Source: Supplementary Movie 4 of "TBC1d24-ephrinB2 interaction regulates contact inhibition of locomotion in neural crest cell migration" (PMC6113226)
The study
The authors use Xenopus embryos and cultured tissue explants to test how Eph receptors, ephrinB ligands and their partner proteins act in the migration of cranial neural crest (CNC) cells and in their contacts with neighbouring tissue.

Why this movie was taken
A CNC explant (green lineage label) and a placode explant (PL, red lineage label) were dissected, placed next to each other on a fibronectin-coated plate and filmed by time-lapse fluorescence imaging. The labels mark which tissue the cells came from; yellow in the merged image marks overlap of green and red. Top row: control CNC with control PL. Bottom row: control CNC with PL from embryos injected with a morpholino (MO) that blocks production of the receptor EphB4. Columns, left to right: green, red, merge. The stated interval is one frame per 1 min; no clock or scale bar is visible in the frames supplied.

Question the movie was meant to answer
How do the CNC and placode explants behave towards each other over time, and does this depend on EphB4 in the placode tissue?

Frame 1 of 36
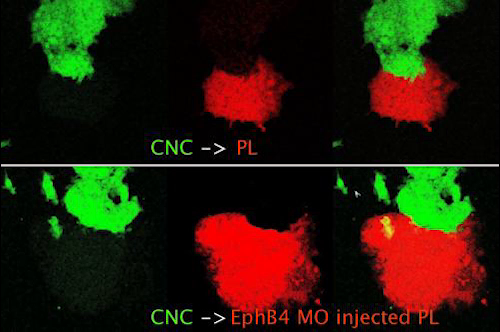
Cranial neural crest (CNC) cells are migratory mesenchyme that will build much of the face; placodes (PL) are neighbouring epithelial thickenings that contribute to sense organs and cranial ganglia. In earlier Xenopus work, the two play "chase and run": placodes secrete the chemokine Sdf1, which attracts the crest, and on contact the cells collapse protrusions at the touching side, so the placode moves off and the crest pursues. This is contact inhibition of locomotion between unlike cells. Eph receptors and ephrins signal only where membranes touch, so EphB4 on placode cells could engage ephrinB on the crest and help trigger this separation. Knocking EphB4 down only in the placode tests that.

Both pairs have already met. In the control, a narrow crest front bearing short finger-like protrusions abuts and slightly overlaps the placode, whose free far edge extends spikes onto the fibronectin. In the EphB4-morphant pair, a broader, smoother crest front sits in a notch in the placode. A few crest cells have left their explant, and one coincides with placode label, so it probably lies on or under that tissue. The morphant placode is also larger, a starting difference to remember. One frame cannot show whether either placode will retreat.

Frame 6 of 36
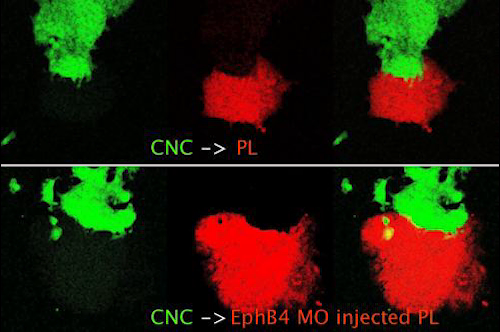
In this five-minute interval the tissues probe one another at their borders, but neither placode backs away. In the control, crest cells at the front push finger-like protrusions farther over or under the placode edge, while the main crest front barely advances. The placode's far edge also holds its place, and some of its spikes shorten. Contact alone has therefore not produced a visible retreat yet; building repulsive signalling and pulling apart adhesions probably takes longer.

The crest facing the EphB4-depleted placode keeps its broad contact and sends a small protrusion over the border. Behind that front the explant loosens as gaps widen between cells, consistent with crest dispersal. One isolated crest cell rounds up. The crest material within the placode area becomes two compact bodies, and a small gap in placode label opens at one of them, so that cell may be wedged into the sheet rather than simply lying above or below it. An EphB4-dependent difference is not yet evident.

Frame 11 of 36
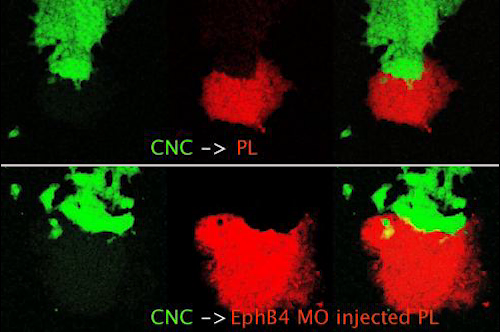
The control pair is remodelling its contact while staying joined. The crest's two central fingers lean together and join into one process, while a finger at the front's flank swells at its tip and almost pinches off as a faint round body over the placode margin. Since fingers merge as well as shorten, this looks more like ordinary protrusion turnover than selective collapse by contact repulsion. The placode's crest-facing edge recedes only slightly and its far edge scarcely moves, so this could be early yielding, not yet a run. A lone crest cell off the explant shortens as its trailing end draws in and its body shifts toward the placode, as a crawling cell does.

Beside the EphB4-depleted placode, the crest keeps its broad contact, and the small process across the border thins and looks almost separate. Slits open behind the front and a detached crest cell shifts toward the placode, so the crest remains motile. This placode's margin recedes by about as little as the control's. Neither placode is fleeing, so EphB4 dependence is still unresolved.

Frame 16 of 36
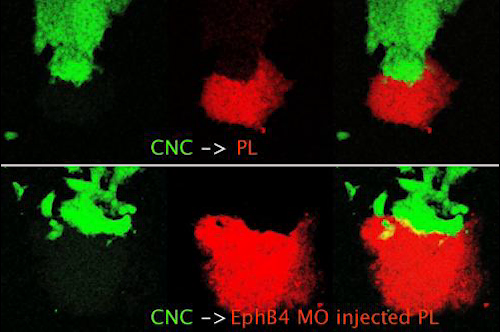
The control placode begins to yield at the contact while its free edge stays anchored. Its crest-facing border recedes along its length and becomes more notched, and the crest front fills that space. The crest's central finger shortens as the front broadens behind it, and a process on its flank lengthens. Local placode retraction, perhaps Eph-driven, could produce this, but so could crest cells pushing on the edge. It is not yet a run. The lone crest cell reorients and drifts back away from the placode, so its earlier approach was probably not sustained chemoattraction.

The crest beside the EphB4-depleted placode now starts to extend over or under the placode margin: its overlap band, thin until now, grows by roughly two fifths or more, mainly along the sloping shoulder. This margin recedes too, but only about half as far as the control's, and the crest outpaces it. Gaps widen behind the front, and an isolated rounded cell spreads pointed protrusions. The two crest bodies within the placode area join into one hooked shape and the nearby gap in placode label lengthens, suggesting local insertion into the sheet. So the control crest advances as the placode gives way, whereas the other crest begins to overlap: a first hint of EphB4 dependence.

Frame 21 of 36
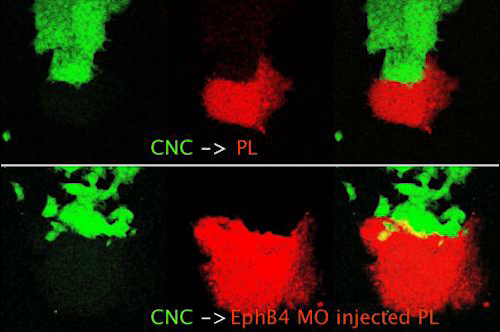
The control placode keeps yielding where it meets the crest, but it still deforms rather than runs. One shoulder of its notch draws back, turning the notch into a flatter, step-like border. The crest front widens into this space, and its edge becomes straighter with shorter fingers. The placode's far edge hardly moves, so the tissue is compacting from the contact side. This fits repulsive contact signalling that weakens local adhesion, with crest spreading into the vacated area, though crest pushing remains possible. The lone crest cell rounds and drifts farther from the placode.

The EphB4-depleted placode gives way by nearly the same distance over this interval, and its shoulder starts to dent beside a neighbouring crest cell. Yielding at the contact is therefore not unique to the control. The crest front creeps forward slightly faster than this margin recedes, so the overlap band widens a little; the front's outer end thins and curls into a hook. The crest cell within the placode area extends a process toward the main front as the gap becomes a slit. What hints at EphB4 dependence is thus how well the placode edge keeps pace with the crest, not whether it moves. The larger morphant placode may also resist displacement.

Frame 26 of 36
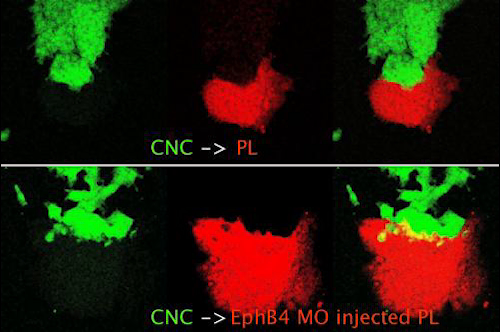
The control crest renews its advance as a wedge, and the placode yields where that wedge meets it. The leading group becomes compact, a cleft opens between it and the crest behind, and its central tip moves a short way forward. The placode's step-like border bends into a deeper, V-shaped notch around this tip. Such a close match makes crest pushing or crawling at least as plausible as Eph-driven placode withdrawal. The placode's far edge stays put, so it still does not run. The cleft suggests the leaders are loosening from their followers, probably as traction stretches the junctions between them.

Against the EphB4-depleted placode, the crest's hooked outer end fills in to a compact block, and many short processes spread over or under the placode margin, enlarging the main overlap band by about half. The margin still recedes a little and dents further at its shoulder beside the neighbouring crest cell, but the crest goes past it. The slit at the embedded crest cell rounds into a compact hole, and a second, fainter dip in placode label appears at the other embedded body, so both may be displacing placode cytoplasm or cells. Growing overlap would fit weakened repulsion, but with one pair per condition this remains suggestive.

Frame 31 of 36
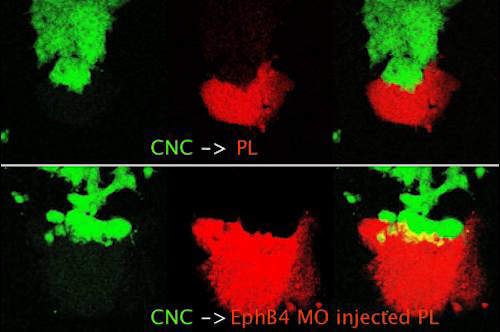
The control placode is starting to loosen internally while the crest presses on slowly. A small gap opens between its bright body and its dimmer flank, then enlarges over the last few minutes. No crest label lies there, so placode cells are probably parting under tension, or simply rearranging, rather than being invaded. The crest's central tip creeps forward, its front becomes jagged with several short points, and the notch follows its shape. The placode's far edge holds: displacement around an advancing crest, not yet a run.

Against the EphB4-depleted placode, the crest front still creeps forward over a margin that barely recedes, but the overlap band now grows more slowly and levels off. The small process that had looked separate is taken back into the front as the crest reaches it. The front's outer end rounds into a smooth knob, and the neighbouring crest cell also rounds up, probably as protrusions retract and cortical tension reshapes them. The isolated elongated cell shortens, then puts out new lobes, consistent with repolarising. The hole beside the embedded crest cell persists and comes to lie right at the placode margin, separated from the outside by only a thin, dim strip, as if the cell's pocket were opening toward the contact.

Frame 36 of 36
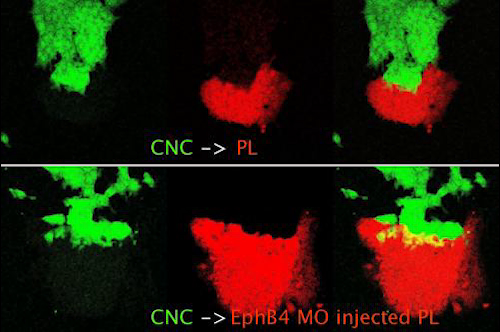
The control crest keeps pressing into the placode while its own tissue comes under strain. The central tip hardly deepens further and the notch still fits around it, while the clefts behind the leaders widen and small gaps appear farther back, consistent with leaders pulling on followers through loosening junctions. The placode's far edge holds. Its internal gap enlarges for two more minutes, then partly narrows but stays open, so rearrangement there is unfinished. The lone crest cell elongates slightly.

Against the EphB4-depleted placode, the crest rearranges without separating. A side arm merges into the stalk behind the front, the smooth knob becomes lobed, and the neighbouring rounded cell re-elongates, so cells repolarise while the overlap persists and widens slightly. The placode margin flattens and recedes a little more, without pulling clear.

By the end, both placodes have yielded at the contact without running, the morphant about three quarters as far as the control, and both crests have advanced by similar distances. The difference is the boundary: the control placode gave way almost as far as its crest came forward, whereas the morphant let crest slide over or under it in a broad band. This fits EphB4 helping to keep the tissues apart, but single pairs of unequal size and starting geometry cannot establish it.

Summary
Neural crest and placode interact through attraction, adhesion and contact-dependent repulsion. In earlier *Xenopus* work, placode Sdf1 draws the crest in, and contact then drives the placode away (reviewed in PMC7012813). Here both pairs already touch at 0 min, and the film covers about 35 min. In the control, crest fingers probe the placode border and the central ones merge by 10 min. The border recedes steadily, is step-like by 20 min, and forms a V-shaped notch around the advancing crest tip by 25 min. Most of this yielding is over by 30 min. The far edge stays nearly fixed, so the placode deforms rather than runs, giving way almost as far as the crest advances.

Against the EphB4-depleted placode, a broad crest front advances a similar distance. This placode margin also recedes, about three quarters as far, and its shoulder flattens and dents. The crest outpaces it: overlap is thin until about 10 min, grows from 11 to 28 min, then slows. Behind the front, the crest opens into strands and separate cells.

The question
The movie answers partly. The main overlap band grows at least fourfold beside the EphB4-depleted placode, against about 1.4- to 3-fold in the control depending on where the edges are drawn (compare frames 1, 11, 26 and 36). The control keeps a sharper boundary. This fits placode EphB4 limiting crest invasion, probably by signalling with ephrinB on crest cells; in *Xenopus* gastrulae, EphB4 in ectoderm is likewise needed for separation from mesoderm, and EphB4 knockdown strongly inhibits separation induced by ephrinB2 (PMC4172438). Neither placode clearly runs, and both yield, so the film does not show EphB4-dependent escape. Single pairs, a larger and brighter morphant placode, different starting geometry and an already dispersing crest all weaken the comparison. Overlap in projection also cannot separate mixing from cells lying above or below. Replicates, an EphB4 rescue and optical sections are needed.

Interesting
1. The crest facing the morphant placode scatters more than the control crest, although both are control tissue (frames 11–36). Placode EphB4 might influence crest cohesion, but gaps at frame 1 make explant variation at least as likely. Confidence is low. Matched explants from the same crest, with cell tracking and cadherin imaging, would test this.

2. A hole in morphant placode label opens at an isolated crest cell by frames 3–4, becomes a slit by frame 21, rounds up by frame 26 and lies at the placode margin from about frame 30. A fainter dip appears at the other embedded crest body from about frame 25. The crest material may have wedged into the epithelium and displaced it. Confidence is moderate for local insertion and low for EphB4 dependence, because crest label was there from the start. Confocal sections with membrane labels, in both conditions, would resolve it.

3. The control placode barely moves its free edge although contact inhibition should favour protrusion there: an early spike is lost by frame 11, and only a thin one reappears around frames 30–34. Single crest cells meeting each other mostly separate within 15 min (PMC5988567), so the cohesive placode may be too strongly anchored or poorly repolarised to respond as fast. Confidence is moderate for the still edge and low for the cause. Rac activity and focal-adhesion reporters, with placode-only controls, would test this.

